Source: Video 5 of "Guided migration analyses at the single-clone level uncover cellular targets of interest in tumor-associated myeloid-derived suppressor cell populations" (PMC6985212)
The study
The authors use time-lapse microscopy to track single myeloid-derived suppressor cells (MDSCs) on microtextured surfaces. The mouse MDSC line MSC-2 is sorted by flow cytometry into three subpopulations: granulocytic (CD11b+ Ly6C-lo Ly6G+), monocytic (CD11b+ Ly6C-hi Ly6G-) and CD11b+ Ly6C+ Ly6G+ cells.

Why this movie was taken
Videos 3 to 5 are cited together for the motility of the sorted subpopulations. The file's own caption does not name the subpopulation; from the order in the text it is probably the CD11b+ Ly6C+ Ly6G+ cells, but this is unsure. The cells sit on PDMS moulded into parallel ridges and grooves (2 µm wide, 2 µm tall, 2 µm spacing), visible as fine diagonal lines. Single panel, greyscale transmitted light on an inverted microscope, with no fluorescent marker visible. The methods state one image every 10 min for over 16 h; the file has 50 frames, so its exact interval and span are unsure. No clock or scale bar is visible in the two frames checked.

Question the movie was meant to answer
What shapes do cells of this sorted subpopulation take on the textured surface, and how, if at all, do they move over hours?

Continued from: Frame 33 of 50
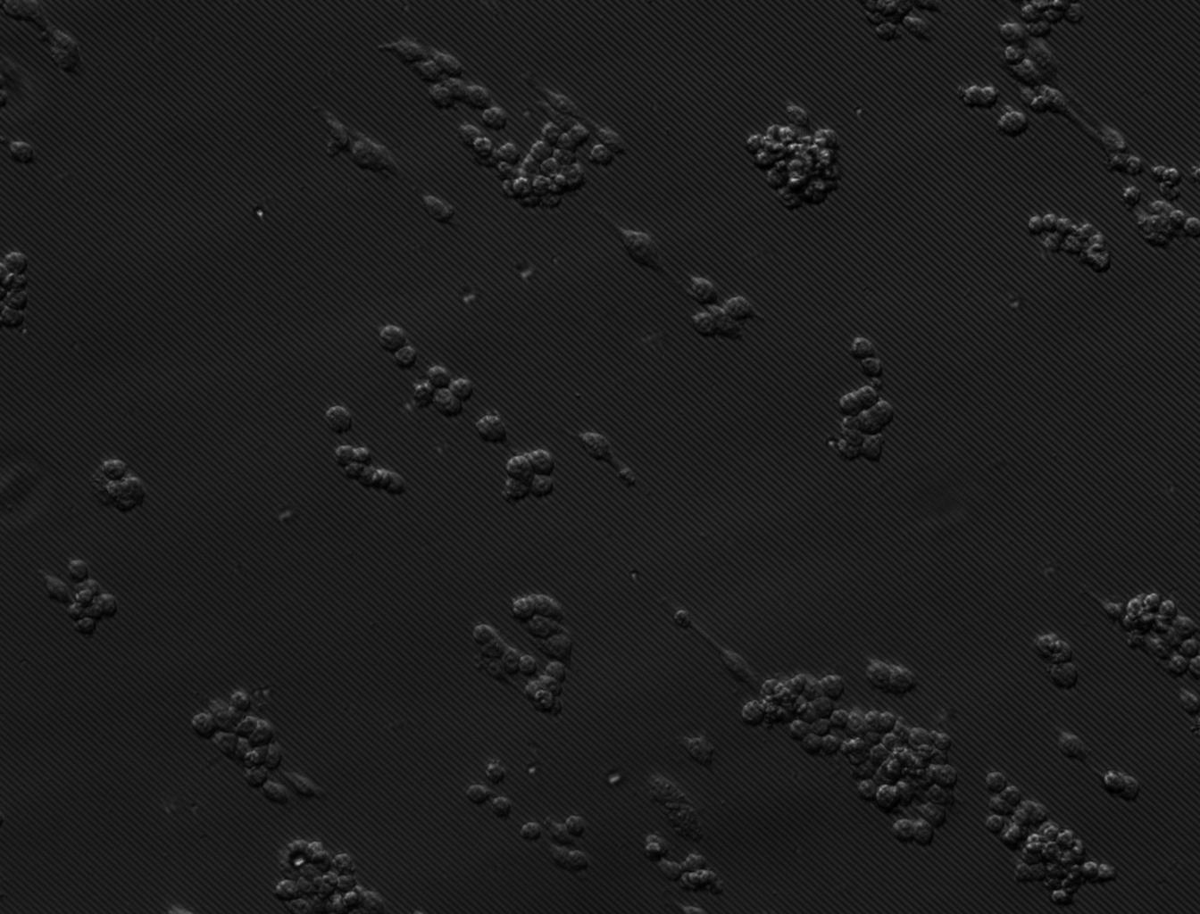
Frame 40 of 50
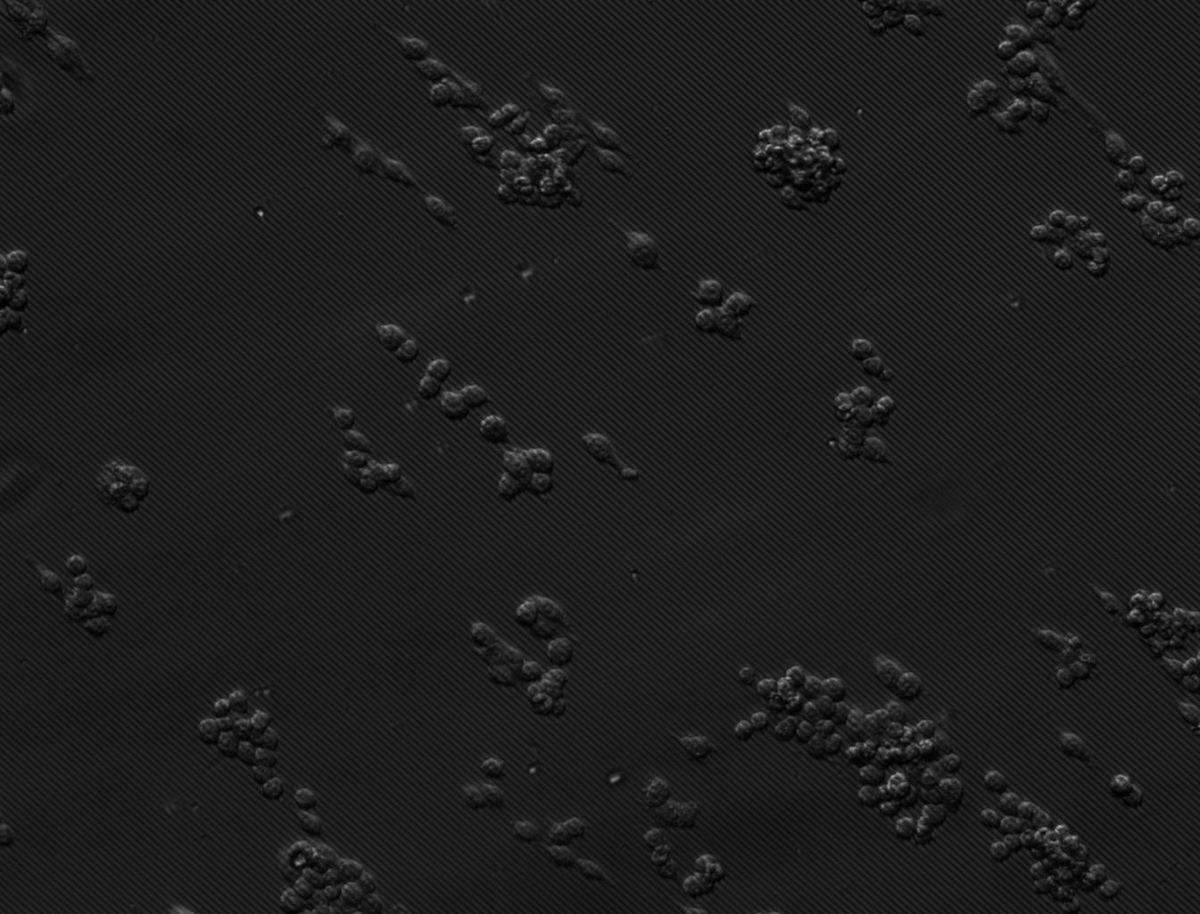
The pull by the large lower cluster ends in retrieval. Its long process persists at first, then shortens over about two frames, and the same small round body, visible in every frame, moves in with it by its largest steps and ends at the cluster's edge. This supports traction, because a body that had stayed still until contact moves as the spindle shortens, although a small cell could also have crawled along the process.

Cells are also linking groups along the ridges. The tail cells of the lower-left cluster move away and bridge to the cluster below, and the spindle clump left of the upper cluster draws out into a beaded row reaching its neighbour. In contrast, the spindle that cleared the central cluster loses its long leading process and trailing strand, shortens and stalls, so losing contact does not ensure continued travel. At the right edge a spindle comes partly into view, process first, and withdraws again along the same ridges.

Right of centre, large oblong cells give way to more, smaller round ones, probably by division. Of the two flat cells left of the large cluster, one regains a clear outline, so it had probably spread thin; its partner stays flat and granular, so death is not excluded there.

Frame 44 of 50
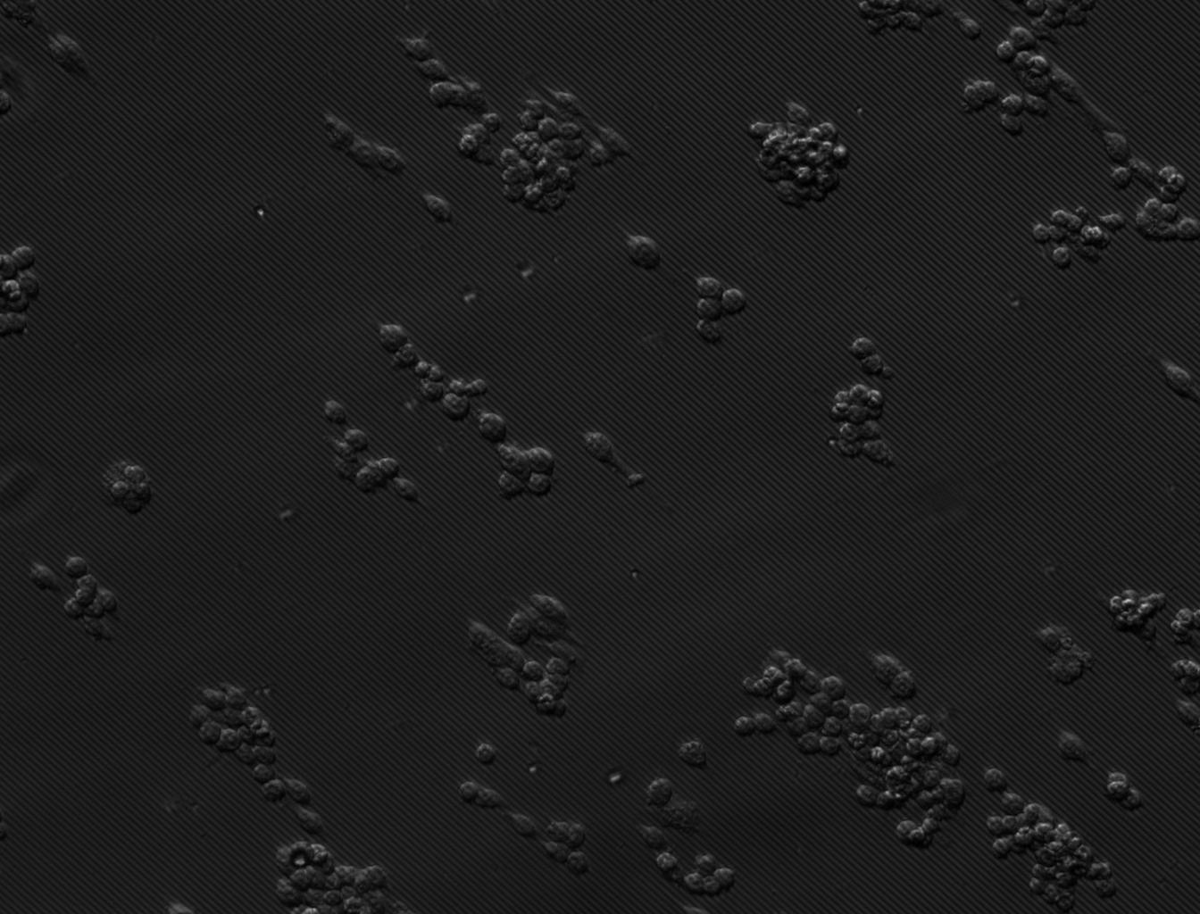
Ridge-aligned cells are making and losing links faster than they build lasting chains. The single spindle between the upper cluster and the four-cell group briefly extends a thin process toward that group along the ridges, then withdraws it with little body displacement. The beaded row left of the upper cluster shortens and detaches from its tail cell, so the bridge I described there was temporary. Tip adhesions that fail under myosin tension would explain both.

Cohesion gains locally in the right-edge cluster. Its upper cells gather into a tight clump, a gap opens behind them, and the spindle at their tip persists for a few frames before being drawn in. Contraction within a group can therefore split a chain.

At the right edge a spindle, probably the one that had withdrawn there, returns by the same process-first route: a thin process appears along the ridges, and one frame later the cell body has filled it, an advance of at least about a body length. In the long chain, a round cell of the middle group elongates, shows a waist and becomes two smaller cells, and a neighbour halves at about the same time, so division continues there.

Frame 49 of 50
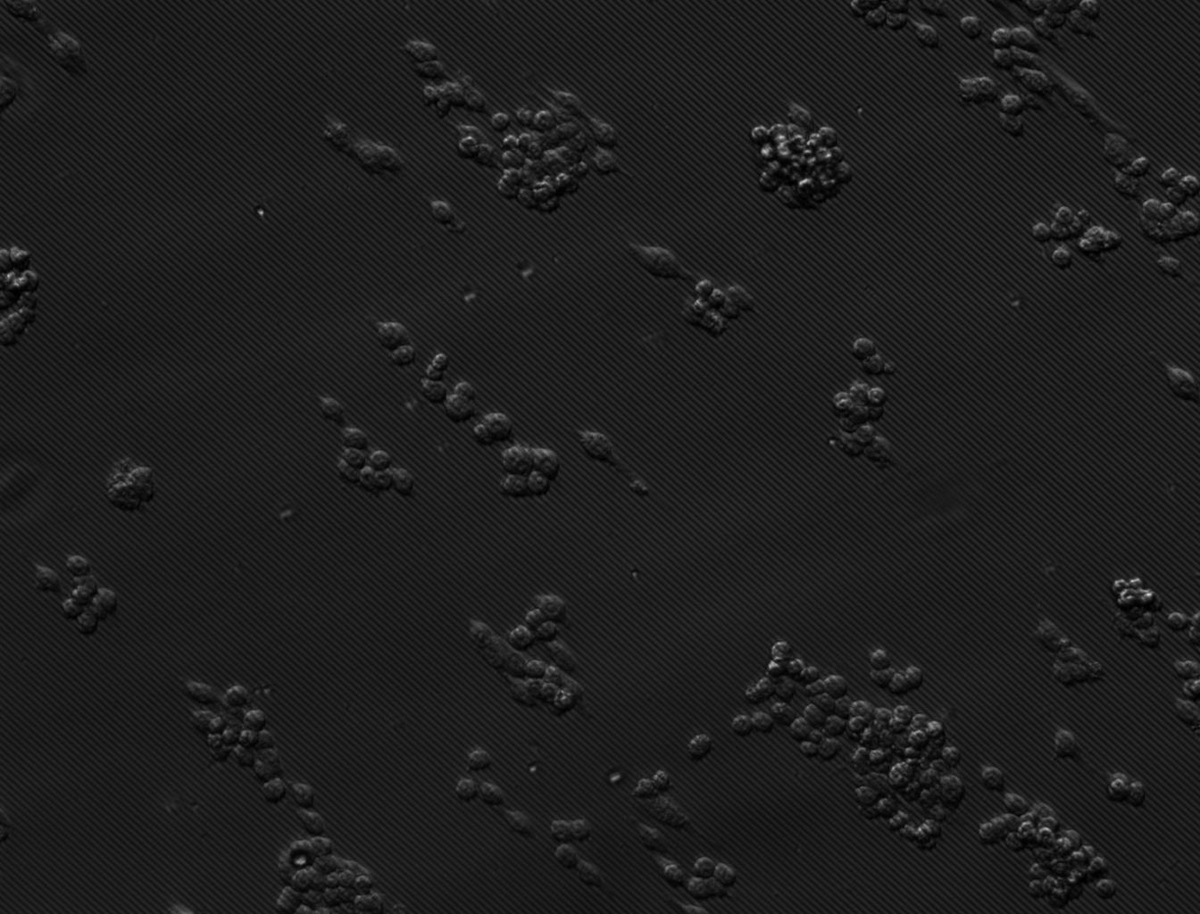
Division continues, and neighbouring cells can divide together. Above the large lower cluster, the tapered cell of a pair rounds up beside its partner, and within one frame both large spheres give way to four smaller cells, two in place of each. Shape loss before halving fits mitosis, and the shared timing would be expected of sister cells, though their lineage is not seen. In the small four-cell group near the centre, one large sphere also becomes two cells, and others halve over the following frames.

Ridge-guided linking also resumes. The single spindle by the upper cluster, which had withdrawn its process, stays short and then stretches along the ridges within the last frame, nearly meeting the central group, itself now more compact with smaller cells. The failed link was therefore probably a pause in repeated probing. The tight clump at the right edge meanwhile lets cells out along the ridges, so its contraction was reversible too.

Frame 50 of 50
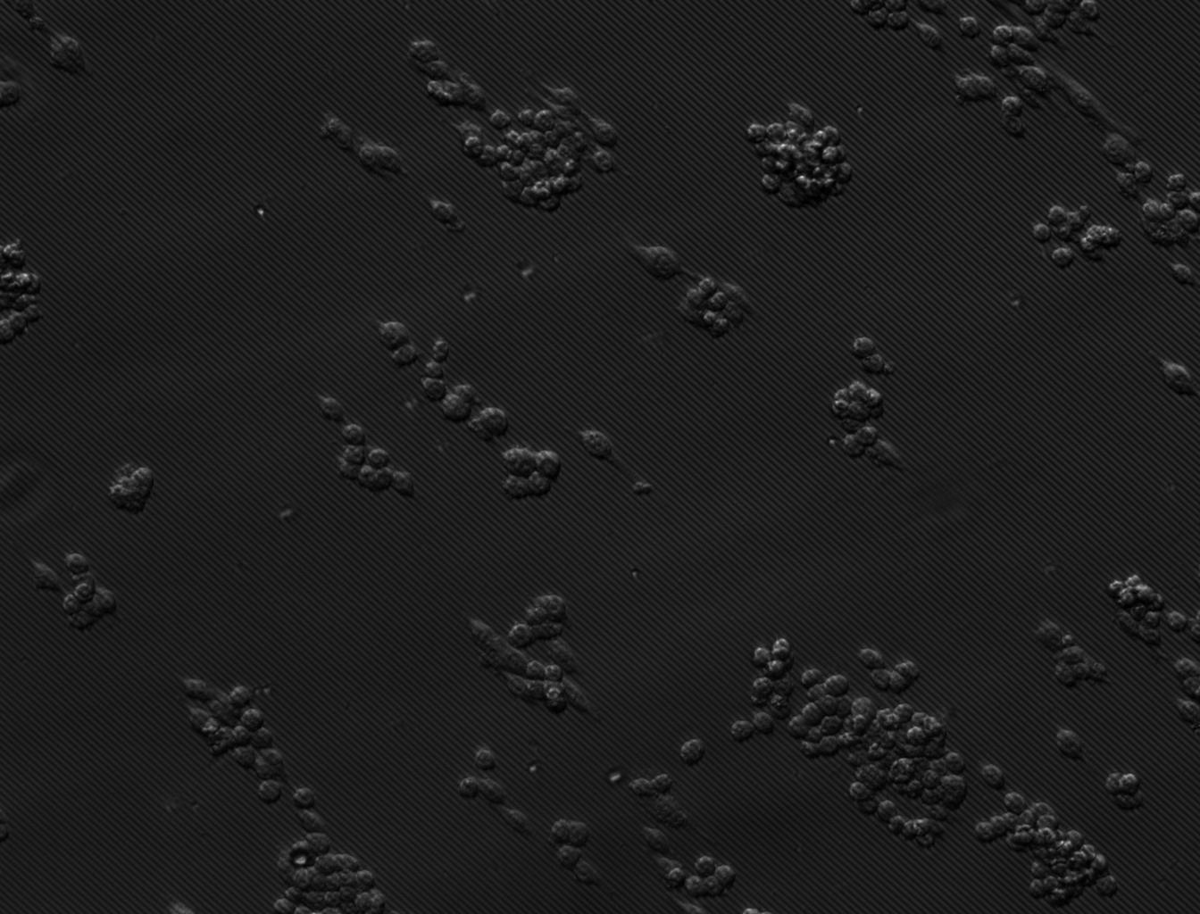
Cohesion and ridge guidance are still redistributing cells as the movie ends. At the upper end of the large lower cluster, loosely strung cells draw into a short column and a gap opens between them and the main mass. Local contraction probably pulls neighbours together while weaker contacts give way, as in the right-edge clump, which now stretches further along the ridges.

Guided protrusion continues where cells have a free edge. The clump left of the large cluster and the small group right of centre each show a clearer tapered cell pointing along the ridges, while that group's upper cells stay packed in a rosette. The single spindle by the upper cluster stays extended toward its neighbours without merging.

Over the whole movie, this subpopulation shows both round and spindle shapes, and some cells switch between them. Spindles can travel along the ridges in either direction, but most movement is local, and division adds cells to the groups.

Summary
MSC-2 cells on the ridges balance cohesion with neighbours against ridge-guided protrusion, probably through actin extension, adhesion and myosin contraction. At 10 min per frame the movie spans about 8 h; if it covers the stated 16 h, the later figures apply.

At the start, most cells are round and grouped, while a minority are spindles aligned with the ridges. From frame 2, and through frame 12 (about 2–4 h), tapered and round cells round up and divide in place, and by frame 18 one daughter in the long chain elongates again. One flank of the small central cluster is a shuttle: a spindle slides out towards the upper cluster and returns (frames 12–18), a body then fills a process on the far side (to frame 23, 4–7 h), and by frame 28 (4.5–9 h) the cluster protrudes the first way again. By frame 33 a spindle has left, later stalling. Between frames 30 and 40, the large lower cluster extends a process and retrieves a small body. To frame 50, groups still link, split, compact and gain cells; the area covered by cells rises by roughly a quarter over the movie.

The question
These cells take two main shapes, round (mostly in pairs, chains and clusters) and spindle-like with thin processes along the ridges (frames 1, 12, 28, 40). Some switch shape, often through division (frames 4–18, 20–28). Spindles travel along the ridges in either direction, usually extending a process that the cell body then fills, but their excursions are mostly a few cell diameters and often reverse (frames 12–33, 35–44). Small, irregular, solitary cells are the steadier movers early on; one advances roughly 20 µm per frame, oblique to the ridges (frames 1–7). Many clusters barely move.

The movie answers the question partly. Shapes and ridge alignment are clear, and the 4 µm ridge pitch can serve as a scale, but overlap prevents reliable tracking in groups and speed still needs a known interval. Supplementary Video 1, on a surface without visible ridges, shows spread cells with processes in many directions, which supports the texture as the cause of alignment. It may not be the same sort, so this movie cannot show which behaviour belongs to the subpopulation.

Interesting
Grouped cells divide, sometimes together. Two touching spheres above the large lower cluster become four cells in one interval (frames 47–48), and the small central cluster goes from about four large cells to more, smaller ones (frames 44–50). Sister cells could share cell-cycle timing, so some clusters may be clones. Division is clear; common lineage is tentative. Nuclear and FUCCI cell-cycle reporters with lineage tracking would test it.

A spindle process may capture and haul in cargo (frames 30–40). The body stays still for over twenty frames, then moves once the process reaches it. This could be traction on debris or a weakly attached cell, or the cell may have crawled along the process. Confidence is high for retrieval and low for mechanism. Labelled beads, faster imaging and myosin inhibition would separate these.

The compact rosette in the upper field stays in place and almost entirely round while nearby chains align (frames 1–50); only a cell at its edge tapers, lastingly from about frame 32. Strong cell–cell adhesion may override guidance, or its cells may attach poorly or be unhealthy. Its persistence is clear, its cause is not. Viability dyes, adhesion staining and gentle dissociation, checking whether freed cells align, would test this.

